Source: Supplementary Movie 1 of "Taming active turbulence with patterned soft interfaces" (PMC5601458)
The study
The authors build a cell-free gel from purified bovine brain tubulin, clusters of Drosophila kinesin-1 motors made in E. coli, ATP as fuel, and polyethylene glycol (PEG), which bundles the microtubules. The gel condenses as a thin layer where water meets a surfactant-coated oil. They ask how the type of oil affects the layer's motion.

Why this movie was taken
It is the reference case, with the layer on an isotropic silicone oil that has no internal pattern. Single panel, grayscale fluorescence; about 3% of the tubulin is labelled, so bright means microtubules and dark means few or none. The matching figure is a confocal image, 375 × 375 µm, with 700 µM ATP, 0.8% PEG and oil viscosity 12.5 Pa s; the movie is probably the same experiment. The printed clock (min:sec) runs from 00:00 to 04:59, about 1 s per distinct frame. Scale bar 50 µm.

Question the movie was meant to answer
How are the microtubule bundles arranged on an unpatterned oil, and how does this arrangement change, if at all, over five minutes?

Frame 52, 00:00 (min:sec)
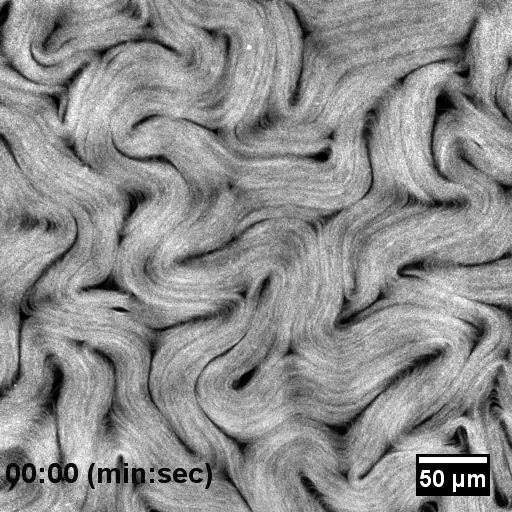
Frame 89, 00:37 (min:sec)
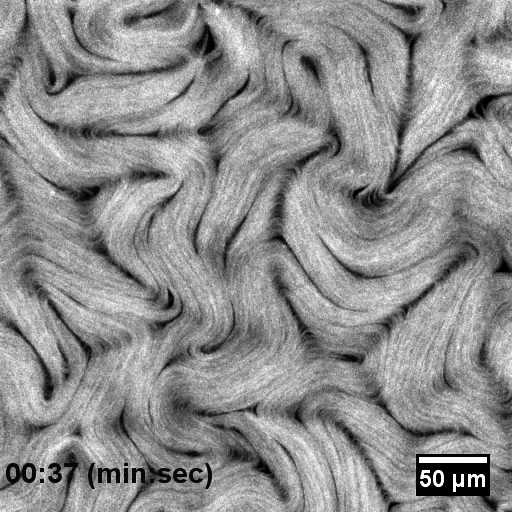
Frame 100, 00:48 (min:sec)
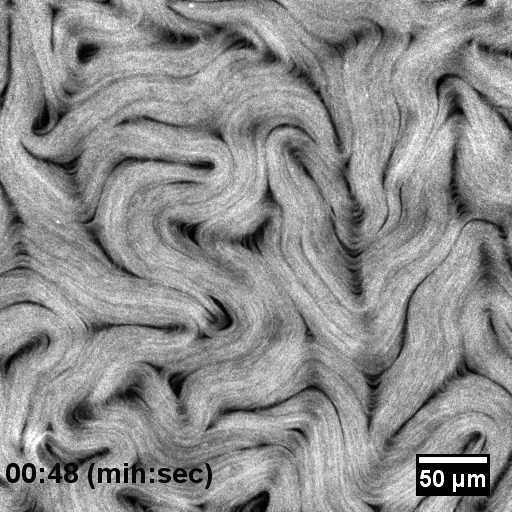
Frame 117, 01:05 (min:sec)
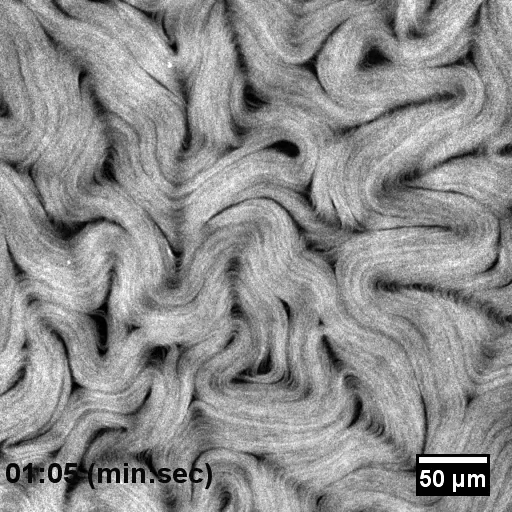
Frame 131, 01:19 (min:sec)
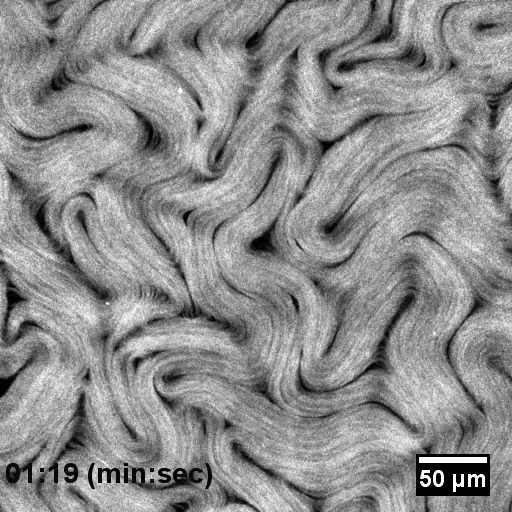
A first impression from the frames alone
An older flaw may seed the defect pair born in the deep U at about 00:26. Seen: a small slit parallel to the bundles lies near the right edge at 00:00. Similar slits at 00:08, 00:17 and 00:25 fit one steady leftward path of about 2.2-2.4 µm/s, ending inside the band that becomes the deep U. By 00:34 a strand-crossed gap lies just below that place. Note 1 describes the slit as newly opened at about 00:26 and attributes the pair to buckling alone. Inference: a neutral flaw carried in by the flow may lower the local cost of parting, so bent bundles split there, as cracks in solids start at flaws. If so, where defect pairs appear would depend partly on the layer's damage history as well as on bend. Only sampled panels link the slits.

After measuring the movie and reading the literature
Drifting slit joins, but doesn't start, gap
In one event, a tiny dark slit in a moving sheet of microtubules kept its size for over 20 seconds while it was carried along, but when the sheet split at a nearby sharp bend the new gap first showed about 11 µm away and the slit only became part of it later.

The key population test failed: my comparison of pair births with matched places found no clear excess near slits, but it missed both known examples, so it says nothing. What follows rests on one event, with two other slits followed frame by frame.

The first reader linked a slit near the right edge at 00:00 to slits at 00:08, 00:17 and 00:25, and proposed that this old flaw seeded the pair seen near 00:30. The link holds; the seeding is not supported.

The slit is one object in every frame from 52 to 89, carried at 2.4-2.7 µm/s until 25 s, about 7 µm by 1.5 µm, nearly unchanged in size for 22 s. No half-charge defect lies within 35 px from t=12 to 27 s. Note 1 is wrong about its age.

The gap shows first somewhere else. In the slit's own frame a separate thin zone appears weakly from t=19-21 s, clear by 24 s, 11-17 µm to the right, in the bend between the slit and a large void. At t=27 s it is at 0.63 of the median, the slit's surroundings at 0.88; the first plus/minus pair, at t=28 s, has its midpoint about 11 µm from the slit. A brighter bundle lies between them. The slit's dark area grows only from about 24-26 s, and it ends as the leftmost of several fissures.

Some measurements go the other way. The slit deepened slowly from t=18 s, a dim patch lies off its lower tip, and slit and zone darken together after 25 s. An influence over 10 µm remains possible. A fate test leans towards darkening at slits (3 of 19 against 6% of nearby points), but is confounded because slits start dark.

Of three slits followed closely, the fan began beside two and at one (frames 140-148). Of 18 viewed, a gap opened beside or at about 5; most others faded. At most 32 such slits of 6 s or more were found, the longest 51 s. Some look like scars of closing seams (inference).

Three other movies, on patterned oil, cannot test this. The source text, Fig. 1 and the supplement's captions do not mention neutral slits. The Active nematics review gives the same bend mechanism.

Verdict: most likely ordinary bend-driven pair birth with an old slit swept into its edge. The slit's persistence is seen; control of birth sites by past damage is untested.

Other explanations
First two exclude the main account; the rest can coexist with it.
1. The slit seeds this pair or biases where it opens (about 25%). For: it sits at the zone's edge, deepens from t=18 s, has a dim patch off its lower tip, and ends in the fan. Against: first pair 11 µm away, a brighter bundle between, slit lengthens only after thinning is visible.
2. Different slits joined by eye, or noise (<2%): excluded by every-frame tracking.
3. The nearby void concentrates the strain (about 30% as a contributor, untested). For: the thin zone lies between void and slit and later meets the void corner. Against: a bright ridge also separates them at first.
4. The slit is a dark inclusion (debris or droplet), not a hole (about 25%, unresolved). For: steady 7 x 1.5 µm shape, bright flank. Against: it opens into a longer fissure after t=24 s; some other slits arise from closing seams.
5. Seeding happens elsewhere in the movie (about 20%). For: 1 of 3 closely followed slits opens at its own place (frames 140-148). Against: 2 of 3 open beside it; most slits viewed fade; no excess of births near slits, though that test was weak.

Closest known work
Nearest opened: PMC6104062 (Active nematics review, keyword passages). Same material; pairs form 'as a bundle bends, and then separate', and void regions are defect cores; bundle extension in dense gels is followed by fracture. The pair birth here is the same mechanism; what is left as new is only that charge-neutral slits can persist for tens of seconds and be taken into a bend gap. The passages returned do not discuss older flaws as seeds.
PMC5601458 (source, opened): same movie, void regions as defects, pairs by bend/buckling; neutral slits not treated.
PMC12136475 (defect merging in light-controlled microtubule-motor networks, abstract only): cracks self-close; related to healing, different network, no pair births.
PMC10165807 (patterned extensile stress, abstract only): steers the bend instability through activity, not through holes.
No paper on slit-seeded pairs in 6 searches, limited to open-access titles and abstracts.

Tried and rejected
1. PIV flow agreed with the slit in y (r=0.81) but not in x (r=0.15; probably aperture problem and windowing bias); not used for controls.
2. First slit catalogue too permissive (about 123 candidates per frame; an earlier version, a check, gave no output); replaced in a check. Its detector did not find the example slit cleanly in several frames.
3. Births near slits, matched for bend and brightness: 37 births, 2 within 20 px against control 0.03, p=0.33; within 25 and 35 px p=0.08 and 0.07, leaning towards an excess. Stricter neutral slits and 75 births: 1 within 20 px against 0.8 expected, p=0.55. Both the example pair and the slit-centred opening near frame 146 were missed, so neither result counts.
4. Fate test: darkening below 0.6 of median within 7 s of track end at 3 of 19 slits against 6% of points 16 px away; mean difference -0.10, Wilcoxon p=0.003. It leans towards seeding, but has no baseline correction: slits start dark, and tracks can end because the dark area grows. The clearest slit-centred case scored only 0.65.
5. Defect positions jump between frames after t=30 s; only the first detection is used.

